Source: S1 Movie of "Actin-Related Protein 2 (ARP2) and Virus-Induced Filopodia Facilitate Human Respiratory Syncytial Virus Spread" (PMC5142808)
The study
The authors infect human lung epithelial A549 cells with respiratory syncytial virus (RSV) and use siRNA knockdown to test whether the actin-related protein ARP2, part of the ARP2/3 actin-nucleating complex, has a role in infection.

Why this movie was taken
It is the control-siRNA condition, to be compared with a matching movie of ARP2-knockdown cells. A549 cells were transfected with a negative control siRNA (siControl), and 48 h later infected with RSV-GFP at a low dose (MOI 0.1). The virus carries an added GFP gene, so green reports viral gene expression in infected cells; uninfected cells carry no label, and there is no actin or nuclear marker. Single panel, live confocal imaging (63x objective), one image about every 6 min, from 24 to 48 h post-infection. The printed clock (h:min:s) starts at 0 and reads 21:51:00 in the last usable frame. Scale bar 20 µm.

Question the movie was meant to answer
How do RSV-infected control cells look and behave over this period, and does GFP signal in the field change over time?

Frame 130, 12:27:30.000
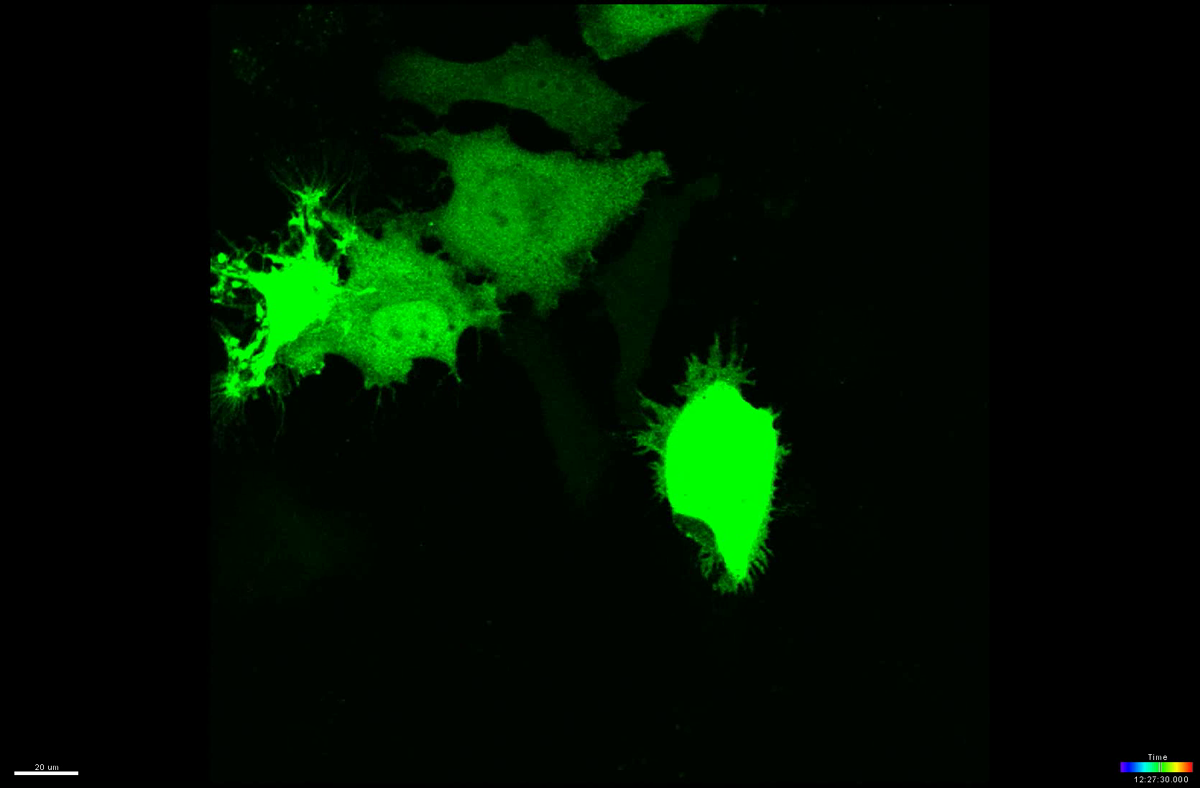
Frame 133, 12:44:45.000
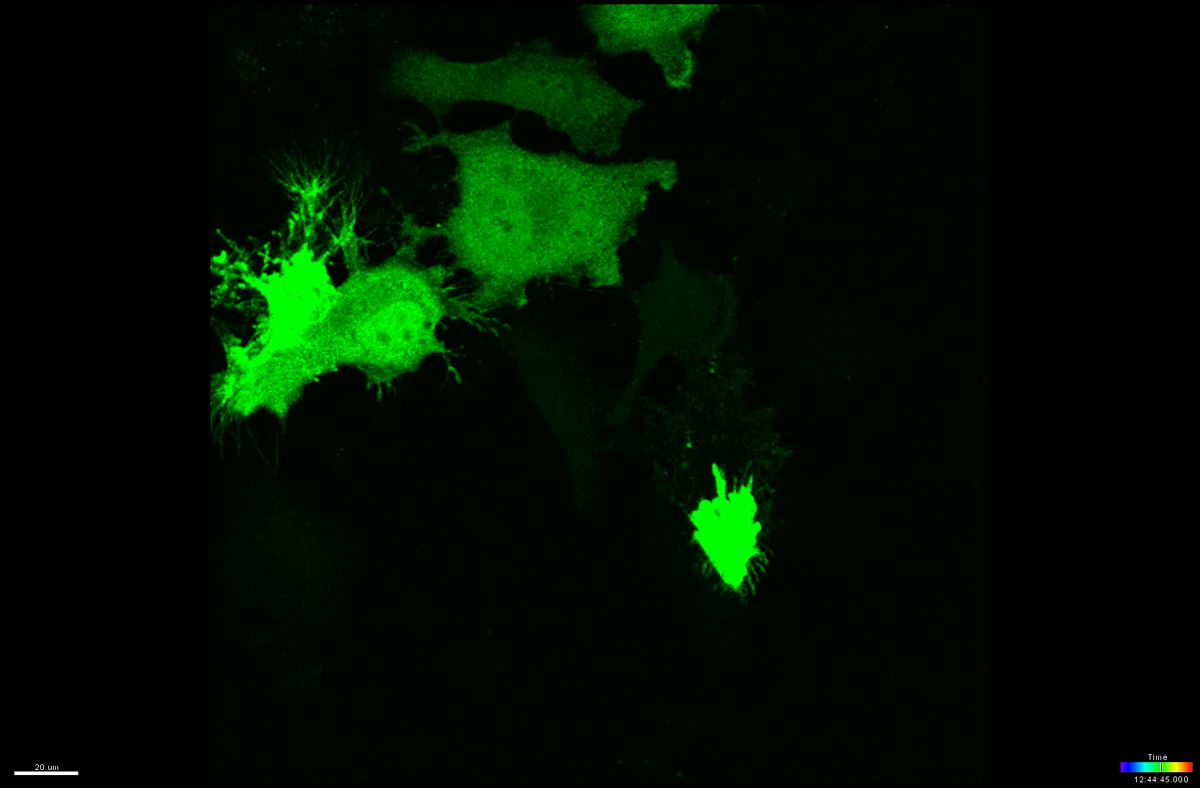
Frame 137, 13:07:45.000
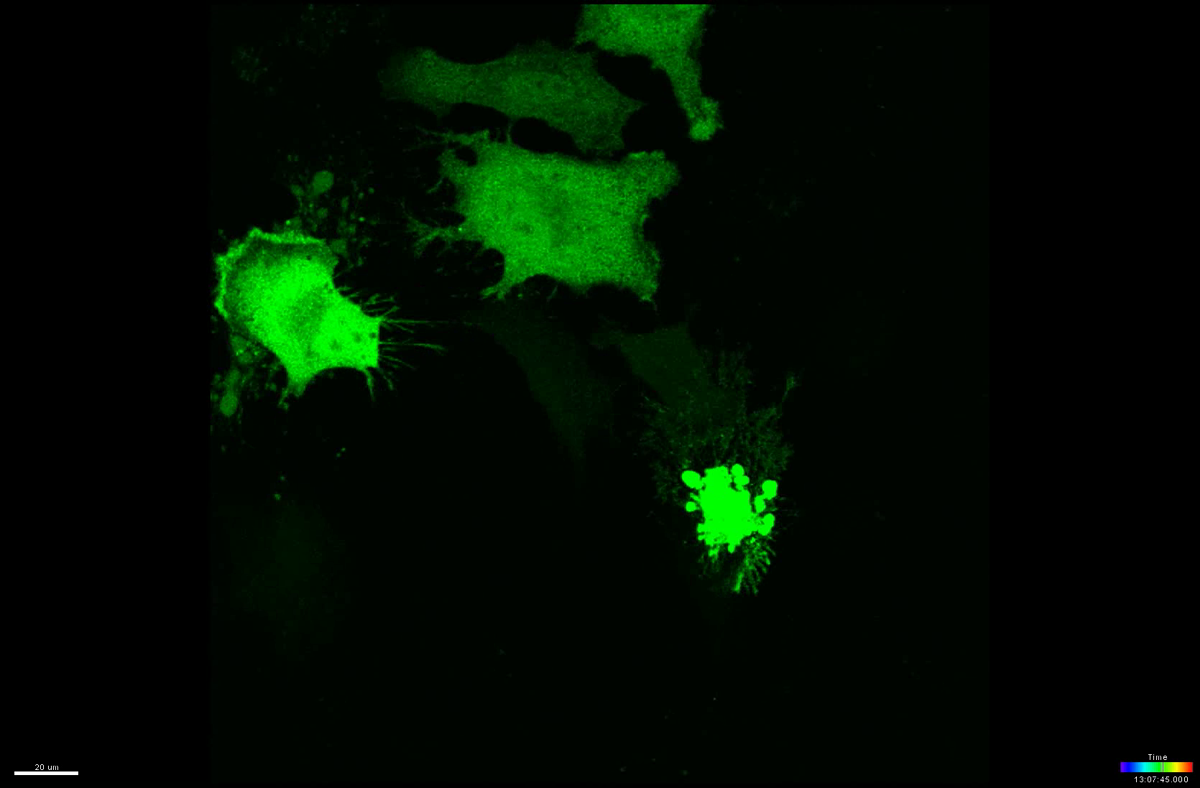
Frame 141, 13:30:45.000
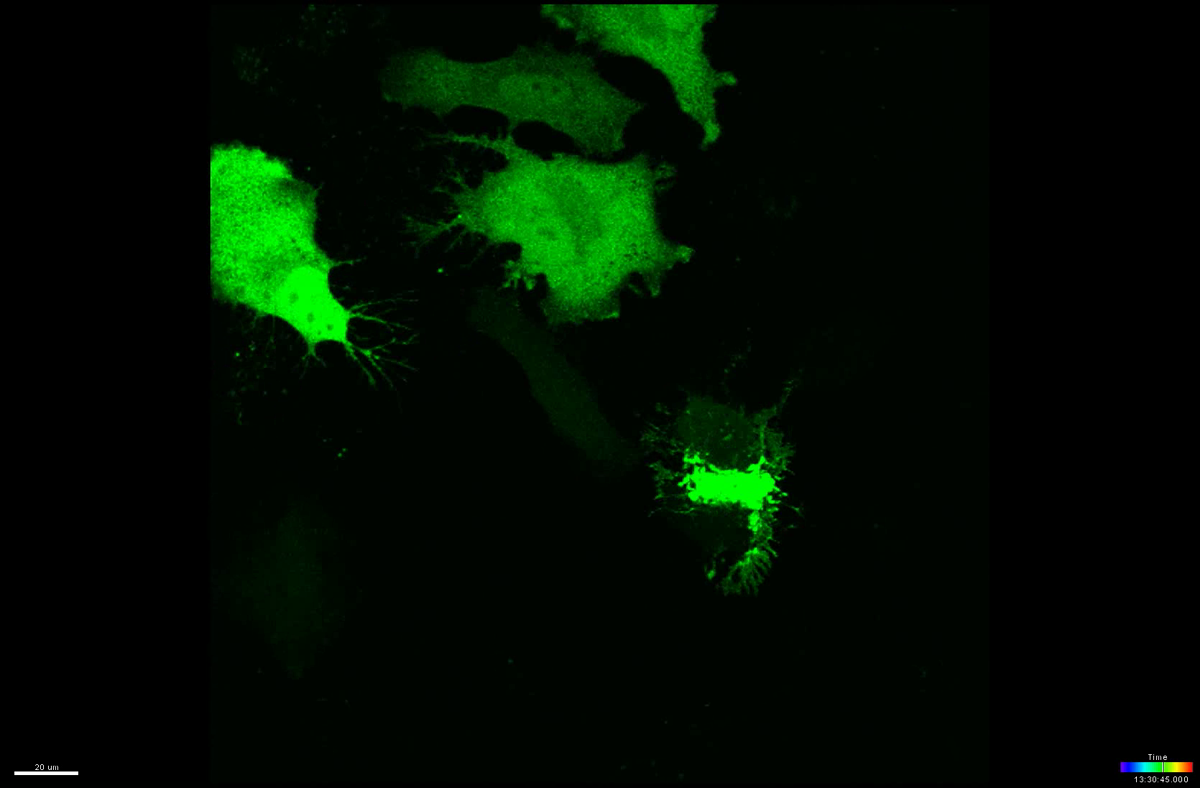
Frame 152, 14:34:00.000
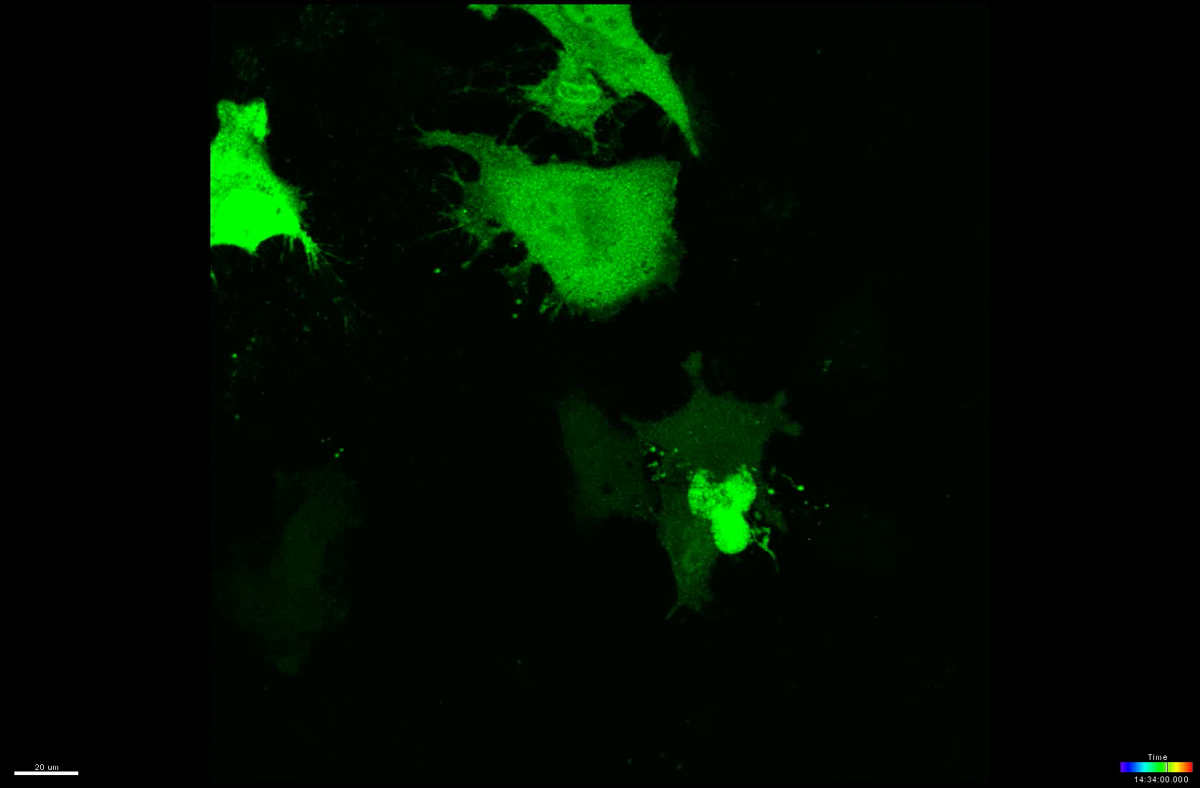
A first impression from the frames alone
A cell brightens strongly while crossing a dying neighbour, then collapses hours later. This cell is moderately bright at frame 124, lies against the bright branched core at frames 130-133, and is much brighter by frame 137, when the core is no longer distinct. It stays spread while brightening to near saturation by frames 150-163, and is a compact ball at frame 169. The step could be its own rising viral expression, changed thickness, overlap with the remains, engulfment of GFP-filled material, or RSV F-driven merger with the dying cell. The coincidence with loss of the core makes cytoplasm transfer worth testing. Only one nucleus is clear, and brightening continues after the cell leaves, which favours its own expression for at least the later part.

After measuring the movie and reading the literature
Infected cell brightens steadily while crossing dying neighbour
In the one event examined, a virus-infected lung cell that crawls across a dying neighbour becomes very bright and later collapses, but its brightness was already climbing before the contact and does not jump when the neighbour's green content disappears.

This movie cannot say who made the GFP: there is one label, one optical plane, and the display clips after about frame 140. It can say whether the brightness changed when the neighbour's content vanished.

An infected A549 cell meets a brighter infected cell, stays against it as it collapses, crawls over its place, and collapses itself about three hours after the core vanished. That is one event of one.

The cell was brightening long before. Its whole-cell signal rose from 0.26M to 1.06M display units over frames 74-97 while alone, and reached 2.21M by 119, before the neighbour rounded. For frame 137, four of six fits to earlier frames predict 3.04-3.50M; 3.14M was measured. A line through frames 74-100 predicts only 2.37M, though it already falls short at 119; an exponential predicts 10.5M.

Between 136 and 137 the region loses at least 1.37M, yet the nuclear median does not change. Since the median is near the ceiling, I checked the lower percentiles: 216 to 219 and 238 to 233. A fast-mixing gain of 20% of the loss should add about 21 units. A gain under about 10% remains possible; the 10th percentile does rise by 13 at the next frame.

Bright spots inside the cell at 137-140 are few; most at 137-138 sit on the ruffling front, and a few small ones are unidentified. Loss of the core by rupture is inferred from dimming beads; the check away from cells is weak.

Other contacts only partly agree. None of four shows a large jump. Two of four show a small gain as the dying cell disappears: nine grey levels at the second S1 contact and four in S2, which later falls back. At the third S1 contact the touching cells keep roughly a constant ratio to an untouched neighbour, then flatten, unexplained. I therefore make no general claim that neighbours take up nothing.

The passages and figures opened (Figs 3, 7, 8, S2) use the experiment for motility, filopodia and population counts, not single-cell GFP over time. The nearest paper opened, with GFP-poliovirus donor and recipient pairs, describes rising GFP, leakage at lysis and separate recipient expression.

My judgement: for this cell the brightening is mainly its own infection's time course, and the crossing is a coincidence. What remains open is minor uptake, and whether contact affects the time of death.

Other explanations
1. Engulfment or uptake of remains. As the main cause of the brightening: about 0.03. As a minor part (under about 10-20% of the core): about 0.1, not excluded. For: overlap at 131-136; small coincident gains at 2 of 4 contacts; spots inside the cell above local background, 147, 184, 139 and 40 px at frames 137-140 against 3,150 px in the corpse zone at 135. When mapped, most at 137-138 lie on the ruffling front edge; a few small spots inside are unidentified. Against: no step, forecasts.
2. F-driven fusion with the dying cell: about 0.02. For: RSV makes syncytia here. Against: no fast rise in the nucleus; very different brightness kept over about 18 frames of contact; one nucleus seen (no nuclear marker).
3. Focus, thickness or overlap: explains part of the cytoplasmic look at 131-136, and perhaps the small changes at 135-138, when an untouched neighbour also speeds up (9 to 44 units/h). But a top dim cell rises only 58 to 61 over 135-138, so it was not a field-wide jump. Partial contributor, about 0.15.
4. Contact hastened death: untested, n=1; collapse comes about 3 h after the core vanished.

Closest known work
Nearest opened: PMC11598947 (passages). GFP-poliovirus donor and recipient cells are filmed: donor GFP rises, lysis leaks GFP into the medium, recipient GFP rises from its own infection. Same rise-then-loss and same separation of leakage from recipient expression; differs in virus, cell, nanowells and uninfected recipients. 
PMC8100109 (passages): single-cell GFP-poliovirus traces, sigmoid rise, double sigmoid with lysis. 
PMC5142808 (passages): the source; does not analyse this contact. 
PMC10653870 and PMC5040343 (abstracts only): HMPV direct spread through extensions. PMC5501218 unavailable.
Left as new: only a description of one RSV-infected cell crossing one dying infected cell without a detectable jump.

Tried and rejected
Against my reading: straight-line forecast from frames 74-100 leaves 0.77M excess and the exponential fails; 10th-percentile nuclear rise at 138; S1 second contact: upper cell 58 to 67 over frames 98-100 while untouched cells go 63 to 65, and it also gains faster than them from 84 to 91 (28 to 51 against 48 to 57) as contact begins; S2 gain of 4 levels; S1 third contact: touching pair 18 to 41 over 136-154, then nearly flat at 39-46 to frame 170, while the untouched dim neighbour goes 12 to 22 to 33. The ratio there is 1.5 to 1.9 during contact and 1.4-1.6 after, so no clear excess, but the flattening is unexplained and the mask at 154 includes the fading ghost.
Rejected: large step at core loss; field-wide brightness change as the whole cause; bright interior vesicles as a clear sign of engulfment (mostly front-edge ruffle). Literature searches found no RSV efferocytosis between epithelial cells; this is not proof of absence.

